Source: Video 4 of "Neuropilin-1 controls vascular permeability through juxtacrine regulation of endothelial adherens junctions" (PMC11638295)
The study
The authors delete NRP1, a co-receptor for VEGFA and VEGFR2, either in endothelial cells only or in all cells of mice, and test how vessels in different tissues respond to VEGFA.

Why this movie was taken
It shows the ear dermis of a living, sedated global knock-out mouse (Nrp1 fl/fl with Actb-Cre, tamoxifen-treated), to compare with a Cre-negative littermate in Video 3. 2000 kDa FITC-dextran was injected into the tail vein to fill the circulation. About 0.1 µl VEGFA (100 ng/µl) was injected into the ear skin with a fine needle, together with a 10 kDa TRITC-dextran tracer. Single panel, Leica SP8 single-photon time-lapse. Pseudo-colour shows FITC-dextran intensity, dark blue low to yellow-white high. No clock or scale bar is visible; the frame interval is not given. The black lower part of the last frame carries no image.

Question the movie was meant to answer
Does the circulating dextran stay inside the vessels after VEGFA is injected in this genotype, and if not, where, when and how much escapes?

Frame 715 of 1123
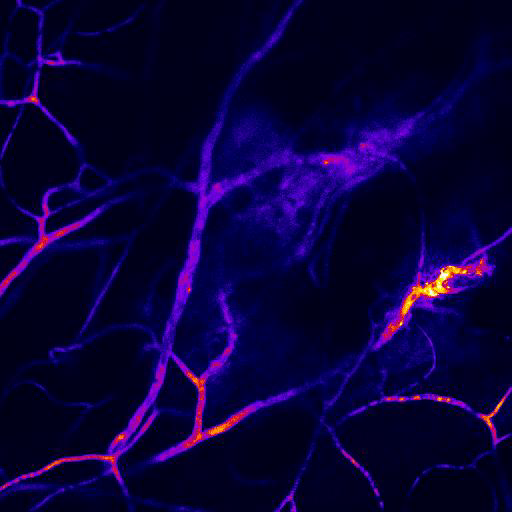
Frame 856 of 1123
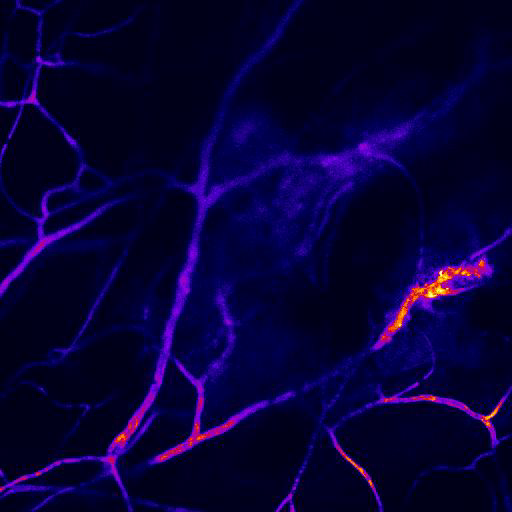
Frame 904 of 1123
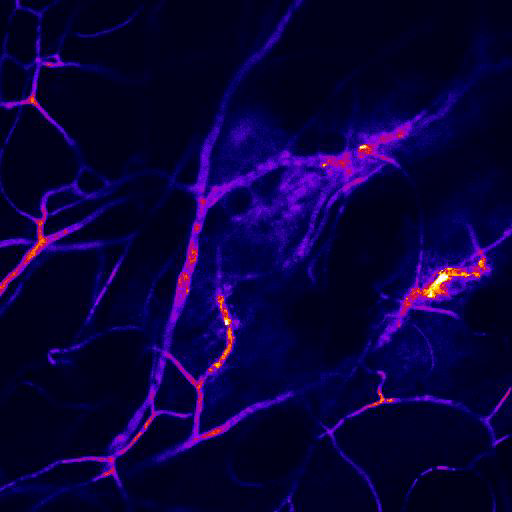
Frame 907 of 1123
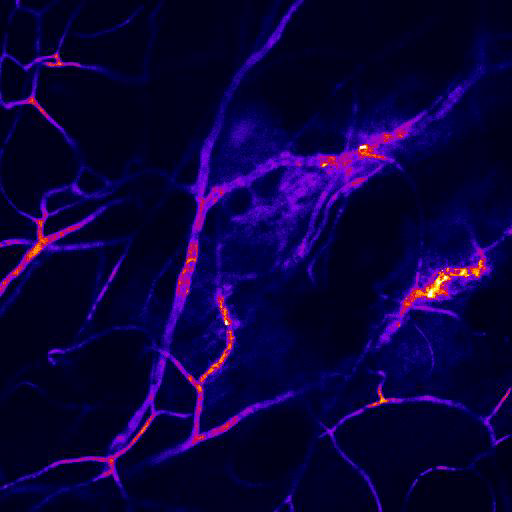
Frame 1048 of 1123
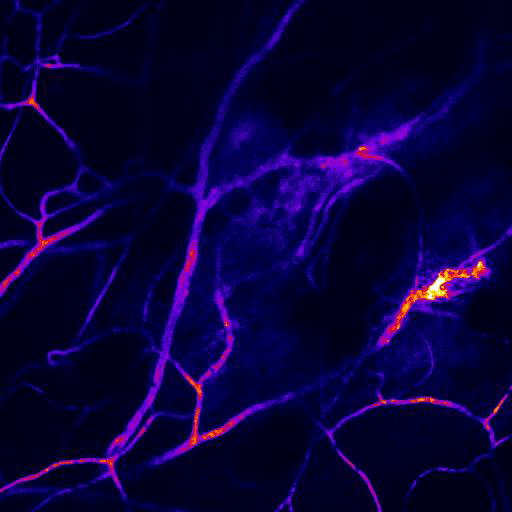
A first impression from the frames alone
Leaky segments gain a granular signal brighter than plasma in intact neighbours, as if dextran were trapped in the wall. Seen: in frames 65-225 the fork's stem is as bright as or brighter than its curved limb. By frames 904-930 the order has reversed: the limb is granular and intense, with a near-saturated spot, while the stem is smoother and dimmer. The upper branch gains a fixed bright spot in the same frames, and the tortuous vessel is granular throughout, so all three probable leak sites share this feature. Known: large colloids and particles can lodge between leaky endothelium and its basement membrane (vascular labelling). Inference: 2000 kDa dextran may be marking leaky walls here. If so, signal on a leaky vessel is not purely lumen signal, and using it as the plasma reference would distort leak measurements. Focus explains part of the brightness, because frame 904 follows a depth jump.

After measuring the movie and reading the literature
Still, grainy dye on one leaky vessel
In this movie one of three leaking vessel segments clearly gained a new, stationary grainy dye pattern while blood still seemed to flow through it, but much of its apparent brightening is refocusing and whether the dye lies in the vessel wall was not tested.

Does dye on a leaking vessel still mean dye inside it? The first reader saw a forked vessel's limb turn granular and brighter than its stem, at sites said to include two others, and suspected dextran trapped in the wall. The deciding tests (depth stack, flush, bleaching, wall marker) cannot be run on these files, so trapping is untested.

Of the three sites, one clearly behaves as described. The junction spot was already bright in frames 1-35 and the tortuous vessel was already structured; the upper branch gained one new spot.

Most of the brightness reversal is focus. The microscope was refocused near frames 573 and 903. Limb/stem was 0.97 in the shallow opening frames, 0.38 by 141-201, 1.40 after the second refocus and 0.66 at the end. With an intact capillary as depth gauge, a 1.5-2.2-fold excess remains, but a few early transitional frames overlap the late values.

The stronger evidence is immobility. The limb's brightness pattern, lost within 40 frames before the leak (0.15-0.21), was later retained (0.42-0.69) while the stem stayed at or below 0.28. It was unlike the early pattern and survived the second refocus (r 0.87), yet the limb kept flickering like flowing blood. Against this, an intact cross-capillary had similar correlation at lower amplitude, the pattern changed between frames 583 and 907 (r 0.16), and 13 of 48 intact segments passed an automated test met by 9 of 18 leaky ones.

Other movies help only partly. In control Video 3, 11 spots brightened from 112 to 200 while haze stayed flat, but they were chosen near their peak and fell to 114 later. Video 5 has one fixed spot in its leak, no brighter than an intact vein by the end, and bright junctions away from it. Video 6 looks free of new granules by eye. Since the spots occur in control Video 3, loss of NRP1 is not required for them.

Best reading, at about 65%: stationary dextran outside the moving blood adds to the limb's signal. Wall pockets, perivascular cells and adherent cells remain open.

The paper does not discuss this in the ear, but shows the same tracer retained as dots along vessels after perfusion in back skin and trachea, and plots raw extravascular intensity, not a lumen ratio. This is a plausible live example of known vascular labelling: a modest caution for anyone using a leaky vessel as plasma reference.

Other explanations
1. Focus. Explains much of the brightness reversal (0.97 in frames 1-17; 1.40 falling to 0.66). Against it as sole cause: equal-focus excess and a new pattern unlike the old; the depth match is incomplete. Sole cause about 20%; contributor certain.
2. Stasis, or platelets or leukocytes on the wall. Flicker argues against complete stasis; adherent cells or a partial clot are not excluded. About 10%.
3. Uptake by perivascular cells. Fits blob-like spots in Video 3; not testable here. About 20%, overlapping with the best reading for some spots.
4. Smooth interstitial haze over the lumen. About 40 units, too weak for the peaks, but can raise the baseline.
5. Plasma-rich junctions or slow-flow niches. Bright fixed junction spots occur without leak (Video 5), and the main junction spot pre-dates the leak. Likely for that spot; unlikely for the limb.
6. Codec artefact. The stem in the same frames lacks the pattern. Under 3%.

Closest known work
Nearest: PMC11638295 (the source; opened). Same tracer; dots of retained dextran along vessels after flushing in back skin and trachea. Left as new: a live view in ear skin of a stationary pattern appearing on one segment while blood still flickers.
PMC6048163 (Honkura 2018; passages opened): same ear assay and stimulus; leakage points of 2000 kDa dextran in venules and Cldn5-low capillaries. No match for 'trapped', 'retained', 'accumulat', 'spots' or 'basement'.
PMC5976979 (not opened; title and opening only): leakage in cremaster venules.
Vascular labelling with colloids beneath leaky endothelium is established knowledge recalled here; search returned no open paper on it.

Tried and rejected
2D patch correlation: vessel edges give high values everywhere (pre limb 0.45, stem_arm 0.65), not discriminating; output was cut off before Video 6 finished.
66-segment census: medians move (leaky 0.40 to 0.65, intact 0.47 to 0.46) but 13/48 intact segments also pass; the two highest SDs are intact. Weak.
Fifth-percentile floor/median: limb 0.67-0.71 before, 0.71-0.77 after; stem 0.57-0.72 before, 0.68-0.74 after; uninformative.
Video 6 movie-wide maxima do not isolate fixed spots.
Growth claim from Video 3 withdrawn: spots chosen at frame 701, near their peak.
Claim that all leaking sites share the feature: rejected (1 of 3).
First registration failed on a software argument.

